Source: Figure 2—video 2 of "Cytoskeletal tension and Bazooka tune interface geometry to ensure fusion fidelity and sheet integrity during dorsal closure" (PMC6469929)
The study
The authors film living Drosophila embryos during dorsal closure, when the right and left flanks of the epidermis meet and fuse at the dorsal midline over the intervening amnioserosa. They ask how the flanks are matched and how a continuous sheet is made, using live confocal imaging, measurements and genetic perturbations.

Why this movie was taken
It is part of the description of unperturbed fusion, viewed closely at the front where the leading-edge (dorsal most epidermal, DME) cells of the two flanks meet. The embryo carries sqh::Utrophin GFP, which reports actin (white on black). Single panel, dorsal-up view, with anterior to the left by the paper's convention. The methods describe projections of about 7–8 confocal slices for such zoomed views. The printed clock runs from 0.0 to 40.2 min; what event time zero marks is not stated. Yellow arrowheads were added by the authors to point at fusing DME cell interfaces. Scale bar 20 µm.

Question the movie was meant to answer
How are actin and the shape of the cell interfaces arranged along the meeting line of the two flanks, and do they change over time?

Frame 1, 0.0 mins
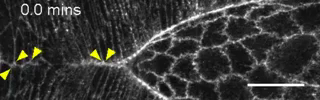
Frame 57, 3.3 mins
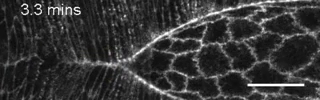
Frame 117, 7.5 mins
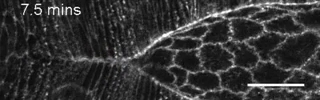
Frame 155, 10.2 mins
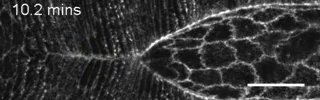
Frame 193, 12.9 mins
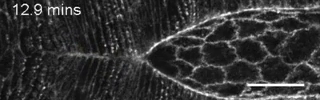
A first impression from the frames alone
Seam actin looks patterned along the body axis, with strong stretches separated by a weak stretch where puncta-bearing cells meet. Seen: at 0.0 min a strong young seam and an older visible seam are separated by a nearly unmarked gap. From about 22 min two strong stretches again flank a weak one, roughly 25 µm apart centre to centre. After the imaging reset, the weak stretch lies where columns of actin puncta from both flanks reach the midline, while the older zigzag beyond it keeps a clear line. Actin therefore does not simply fall with contact age. Inference: cell identity within each segment may set how fast the two cables are cleared after fusion, or how deep the junction lies. Segmental patterning of the epidermis and of its apical actin protrusions is established; a link to seam clearance is my guess.

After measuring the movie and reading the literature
Seam actin lingers in part of each segment
After the two sides of a fly embryo's skin fuse, the actin line along the join does not fade simply from oldest to newest: bright stretches alternate with faint ones, and in a second movie the bright part lay just behind the engrailed stripe in 4 of 5 segments, although a difference in focal depth has not been excluded.

Two needed tests could not be run: imaging through depth with a junction marker, and scoring interface shape in the faint stretches. So what follows is about projected actin, and its cause is untested.

When the two flanks of the fly epidermis zip together, one expects the seam to be brightest near the zipping point and dimmer behind it. The first reader saw strong stretches separated by weak ones. The pixels confirm it. I removed repeated frames, traced the midline with arrowheads masked (14) and tracked the tissue (16). The bands move with the cells. In 2 of 2 weak stretches, an older neighbouring seam is stronger: early, 2.03 against 0.30 (33); later, the second weak stretch fades from 1.81 to 0.49 while the older seam beside it, fused before the movie began, stays above 2 (21). Age alone fails. The pattern survives the imaging reset, though both weak stretches gain somewhat on the strong seam S1 (33). Weak stretches adjoin puncta-rich epidermis by eye, but the correlation is beyond chance in only 1 of 6 frames (16).

The paper's engrailed-labelled actin movie is the nearest available test. The seam is highest just behind the engrailed stripe in 4 of 5 segments (17 of 25 segment-frames, 33; pictures in 17 and 38). In panel A that strip is stronger than the younger window behind it in 9 of 10 segment-frames. Against this, the fifth segment peaks on the stripe in all five frames, and there the puncta-poorest strip once holds the least seam actin. A partly visible sixth segment, seen in one frame, also does not fit. The windows were chosen after looking. Seam and puncta do not correlate consistently in this movie (22), so position in the segment fits better than puncta do.

The best reading is that position within the segment affects how long seam actin stays visible. A junction dipping below the thin projections remains the main rival. Earlier interlocking or modest stretching (21 to 29 px against 26 to 31) may contribute.

The source paper reports actin clearance as contacts interlock, about 11 min after fusion, and shows that Bazooka is needed (29). It pools values by interface shape (18), finds Bazooka comparable at fusing interfaces of both compartments (23), and its Figure 6C shows a patchy seam without comment on position (24). Figures 5, 5-supplement 1 and 6-supplement 1 were not opened. Papers on sealing-border actin (36) and on groove cells at the segment boundary (37) do not describe this pattern in the passages read. Left as new is uneven clearance within the segment, in one main movie and two panels of another. Segmental patterning of apical actin is established, so interest is moderate.

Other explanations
1. Junction depth or focus (about 0.3). For: projections of only 7-8 slices (Methods); focus dips and dark patches occur. Against: at the reset amnioserosa rose 5.7-fold, consistent with a deeper plane or new settings, but B rose only with its background (contrast 3.2-fold, background 3.4-fold) and stayed weak (33). Counter to that: B/S1 raw contrast rose from 0.26 to 0.41, and A rose from 11 to 59, so part of the weakness may be depth. Not excluded.
2. Earlier interlocking in weak stretches (about 0.15 as full cause). The paper ties actin loss to interlocking (23, 28). Not tested.
3. Stretch dilution (about 0.1). B widened from 21 to 29 px between frames 181 and 439 and to 37 at the end; S1 26 to 31 to 34 (21). Too small alone for a roughly 3-fold contrast loss, may contribute.
4. Age alone (below 0.05). Refuted by S1 over B and S0 over A.
5. Bleaching, display scaling, fixed shading (below 0.05). Bands are locally normalised and move with tissue.
6. Brighter flanks lowering contrast. Not the cause: raw contrast before reset 13 in B v 51 in S1 and 61 in S2, backgrounds 23-33 (33).

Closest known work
Nearest: PMC6469929 (source, opened at passages): same movies; actin clearance after fusion and its dependence on Bazooka. Left as new: the within-segment unevenness of clearance in unperturbed embryos, against age order.
PMC7665897 (Steppke, opened at passages): separates leading-edge, sealing-border, cortical and dorsal-hair F-actin and uses Enabled to mark segment grooves; no segmental pattern along the sealed border in the passages read. Supports reading puncta as dorsal hairs.
PMC2882433 (JNK and mixer cells, opened at passages): cells at the segment boundary are groove cells with high Enabled, and the dorsal-most one is reprogrammed; a possible cue. Concerns cell mixing, not seam actin after fusion.
PMC4890672 (predenticles; title and opening only, not opened): patterned actin predenticles; no seam.

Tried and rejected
The first automatic seam path strayed onto puncta and arrowheads (8); rebuilt with hand waypoints and masked arrowheads (14). Seam-puncta correlation in Figure 6-video 3 had no consistent sign (22), so puncta are dropped as the predictor there. Replaced by a puncta-resistant percentile measure in windows set by engrailed (33); the windows were chosen after seeing the pictures and the lag analysis, so this is not an independent test. Matched-age analysis limited because S1, A and half of B fused before time zero. E-cadherin and myosin movies (12, 13) could not be assigned to segment position. Earlier wording that puncta-bearing cells lose actin 'within 10-25 min' is withdrawn: no such duration was measured across segments.

